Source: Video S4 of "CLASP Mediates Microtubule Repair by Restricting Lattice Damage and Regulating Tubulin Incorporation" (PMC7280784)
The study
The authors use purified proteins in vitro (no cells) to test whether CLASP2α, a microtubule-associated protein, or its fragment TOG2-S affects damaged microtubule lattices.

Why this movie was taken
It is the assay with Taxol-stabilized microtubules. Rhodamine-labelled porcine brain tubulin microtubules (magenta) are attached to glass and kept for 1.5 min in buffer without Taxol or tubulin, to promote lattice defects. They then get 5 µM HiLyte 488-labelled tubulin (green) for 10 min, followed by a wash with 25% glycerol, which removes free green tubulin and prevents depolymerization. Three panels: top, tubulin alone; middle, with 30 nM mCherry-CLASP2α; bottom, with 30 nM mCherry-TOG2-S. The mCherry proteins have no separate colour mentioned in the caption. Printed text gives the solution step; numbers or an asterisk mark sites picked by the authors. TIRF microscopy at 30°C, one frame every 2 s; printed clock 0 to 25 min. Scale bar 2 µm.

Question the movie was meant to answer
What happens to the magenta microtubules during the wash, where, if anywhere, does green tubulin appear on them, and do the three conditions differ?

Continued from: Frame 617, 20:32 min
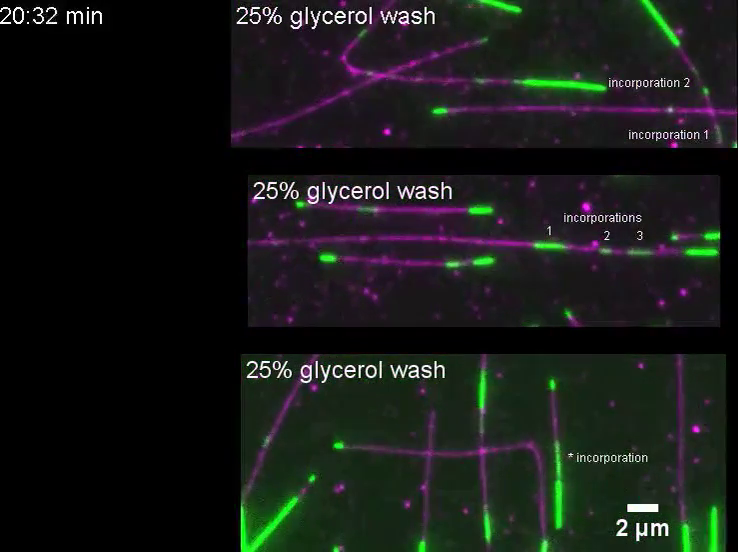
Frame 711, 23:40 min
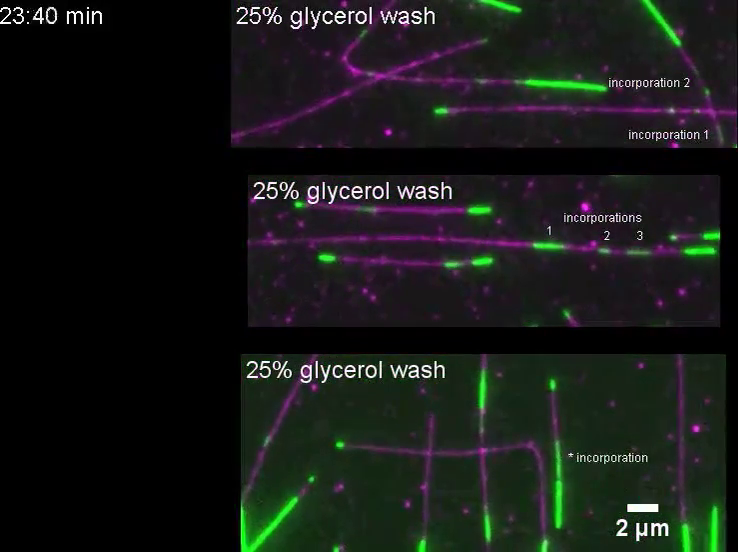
The microtubules keep most of their filled shaft sites while losing tubulin slowly from a few ends. On the short TOG2-S microtubule that lost its upper cap, the rhodamine end retreated only about 0.3 µm in 3 min, roughly a third of its earlier rate. The retreat may have reached better-ordered lattice, though shifts this small are near the limit of measurement. The bent microtubule's cap shortened by about 0.2 µm, and the short fragment's upper cap also shrank and dimmed. CLASP2α caps did not measurably shorten.

CLASP2α sites 1–3 and the TOG2-S asterisk stretch have now survived about 9–11 min without free dimers, keeping about 75–80% of their signal without splitting. The tubulin-alone sites have fared less well: site 2 is down to about 40% and the spot behind the extension to about half, although paler site 1 keeps about 70%. Retention may therefore differ, perhaps because dimers in small or incomplete fillings have fewer neighbours. Unequal site sizes and some bleaching keep this from being a clear effect of either protein.

With tubulin alone, a second HiLyte 488 spot appeared on the long straight shaft by about 21:44 and stayed. Like the earlier one, it probably drifted in and stuck, rather than entering damaged lattice.

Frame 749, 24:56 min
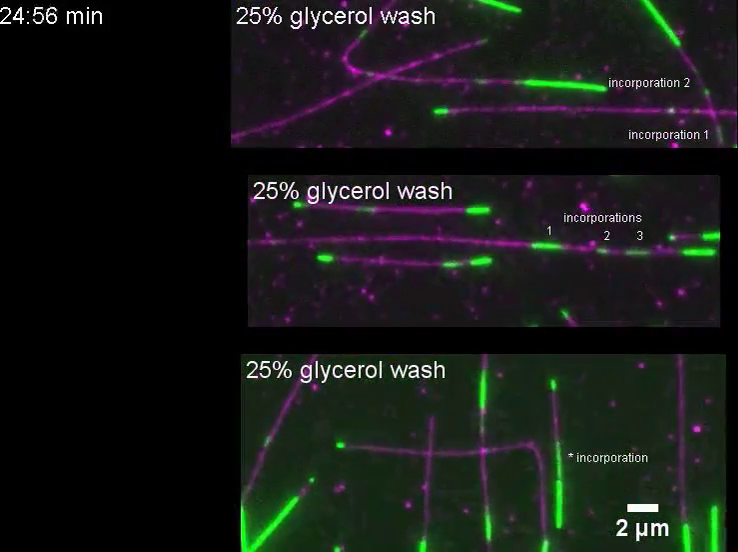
The lattices remain nearly stable in glycerol, with no visible break or fast shrinkage at any end. On the short TOG2-S microtubule that lost its upper cap, the rhodamine end may have retreated another 0.1–0.2 µm in 76 s, which fits continued slow dimer loss but is close to the measurement limit. CLASP2α caps and patches all shifted together by about 0.1 µm, so this is drift of the field rather than shortening.

CLASP2α sites 1–3 and the TOG2-S asterisk stretch persist, now about 10–12 min after free tubulin was removed; the tubulin-alone shaft sites are still present but some are much fainter. The movie therefore shows lasting uptake of new tubulin in all three conditions, less complete at some tubulin-alone sites. The fullest visible repairs are two bridged gaps, about 2 µm with CLASP2α and about 2.5 µm on the TOG2-S crossing filament, which closed sooner. No tubulin-alone microtubule in view began with so complete a gap, so bridging cannot be compared across all three. Restrained end growth is a separate hint for CLASP2α. Both need counts from many microtubules.

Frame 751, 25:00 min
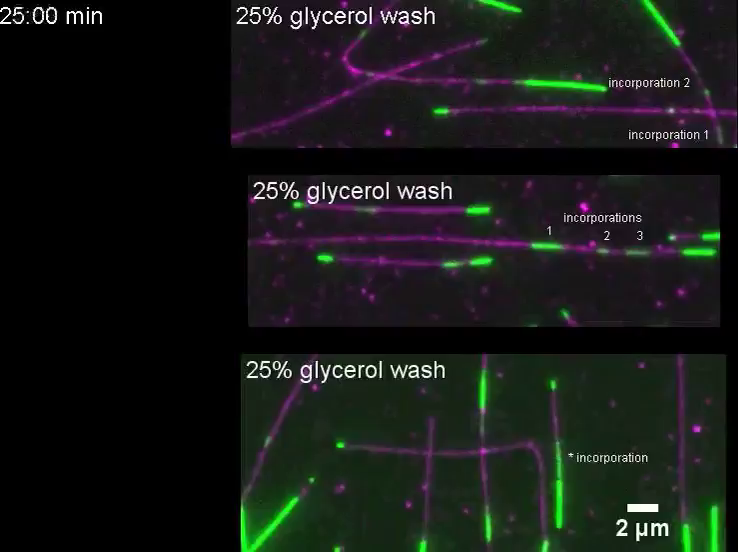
The microtubules did not visibly change in these last 4 s: every end cap, CLASP2α sites 1–3, the TOG2-S stretch at the asterisk and the remaining tubulin-alone shaft sites keep their length and position. Glycerol is probably still strengthening dimer contacts, so any remaining loss from ends is too slow to see over this time.

The asterisk microtubule has two parts: a thinner, paler stretch of about 2.5–3 µm beside the rhodamine lattice, probably partial filling of the shaft, and a brighter segment of about 3 µm at the end, probably new growth. The boundary lies near the rhodamine end seen before tubulin arrived, which supports this reading. With the bridged gap on the crossing filament, this suggests that the TOG2-S fragment may be enough to support repair, but tubulin alone also enters shaft sites. These few filaments show lasting incorporation, not how much either protein increases it.

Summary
Microtubule lattices lose dimers when free tubulin is absent and gain them at exposed edges when it returns. From 00:00 to about 01:40 (02:10 with tubulin alone), rhodamine lattices shortened gradually at their ends and short filaments vanished. Faint stretches present from the start, one with CLASP2α and one with TOG2-S, proved to be gaps once tubulin arrived. Residual Taxol probably kept the loss slow.

Once HiLyte 488-tubulin arrived, ends stopped retreating and sites along shafts acquired new dimers. New tubulin bridged the TOG2-S gap by about 03:00 and the CLASP2α gap by about 06:30. One tubulin-alone extension lost about 0.9 µm at 04:12–04:24 and was rescued. Later assembly went mostly into free ends, especially with tubulin alone and TOG2-S.

Glycerol cleared free tubulin by about 12:44 (TOG2-S), 14:12 (CLASP2α) and 14:48 (tubulin alone). Caps and shaft sites stayed, as expected for lattice-bonded dimers. A few ends then shortened slowly. CLASP2α and TOG2-S shaft sites kept about 65–80% of their signal to 25:00, while some tubulin-alone sites fell to about 40–50%.

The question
The movie answers this partly. During the first wash, rhodamine microtubules shortened from their ends, and at least two had gaps (00:00–02:12). New tubulin then joined ends and local shaft sites in all three conditions (05:20), and the glycerol frames (14:48–25:00) show that much of it was retained.

Shaft sites with tubulin alone were mostly small or pale, with one mostly pale stretch of about 2 µm. They reached about 2 µm of strong label with CLASP2α (site 1) and about 2.5 µm with TOG2-S (crossing filament), plus the paler asterisk stretch. CLASP2α ends, at most about 2 µm long in view, grew less than the most active ends elsewhere. These differences suggest that both proteins favour filling or retention and that CLASP2α restrains extension, but a few unequally damaged filaments cannot establish either effect.

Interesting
1. Some sites mix rhodamine with pale new tubulin (CLASP2α sites 2 and 3, and the asterisk stretch beside its brighter end segment), and small tubulin-alone sites faded most in glycerol. Dimers may have replaced only some protofilaments, and those with fewer neighbours may leave sooner. I am moderately sure of partial replacement, less sure of loss, since bleaching contributes. Bleaching controls with single-fluorophore calibration, or correlative cryo-electron tomography, would test it.

2. The CLASP2α microtubule swung by about 1.3 µm beyond its bridged gap before 08:28 without separating. New lattice may restore a mechanical link. I am fairly sure it stayed joined, less sure that new dimers bear the load, since old protofilaments may remain. Bending repaired and unrepaired gaps with flow or an optical trap would test this.

3. The sharp bend in the TOG2-S microtubule took up no obvious tubulin, although its end did. Sustained curvature may not open the lattice enough, or repair there may be too small to see. My confidence is low, from one filament. Mapping incorporation against curvature, with bends imposed at known times, would test it.

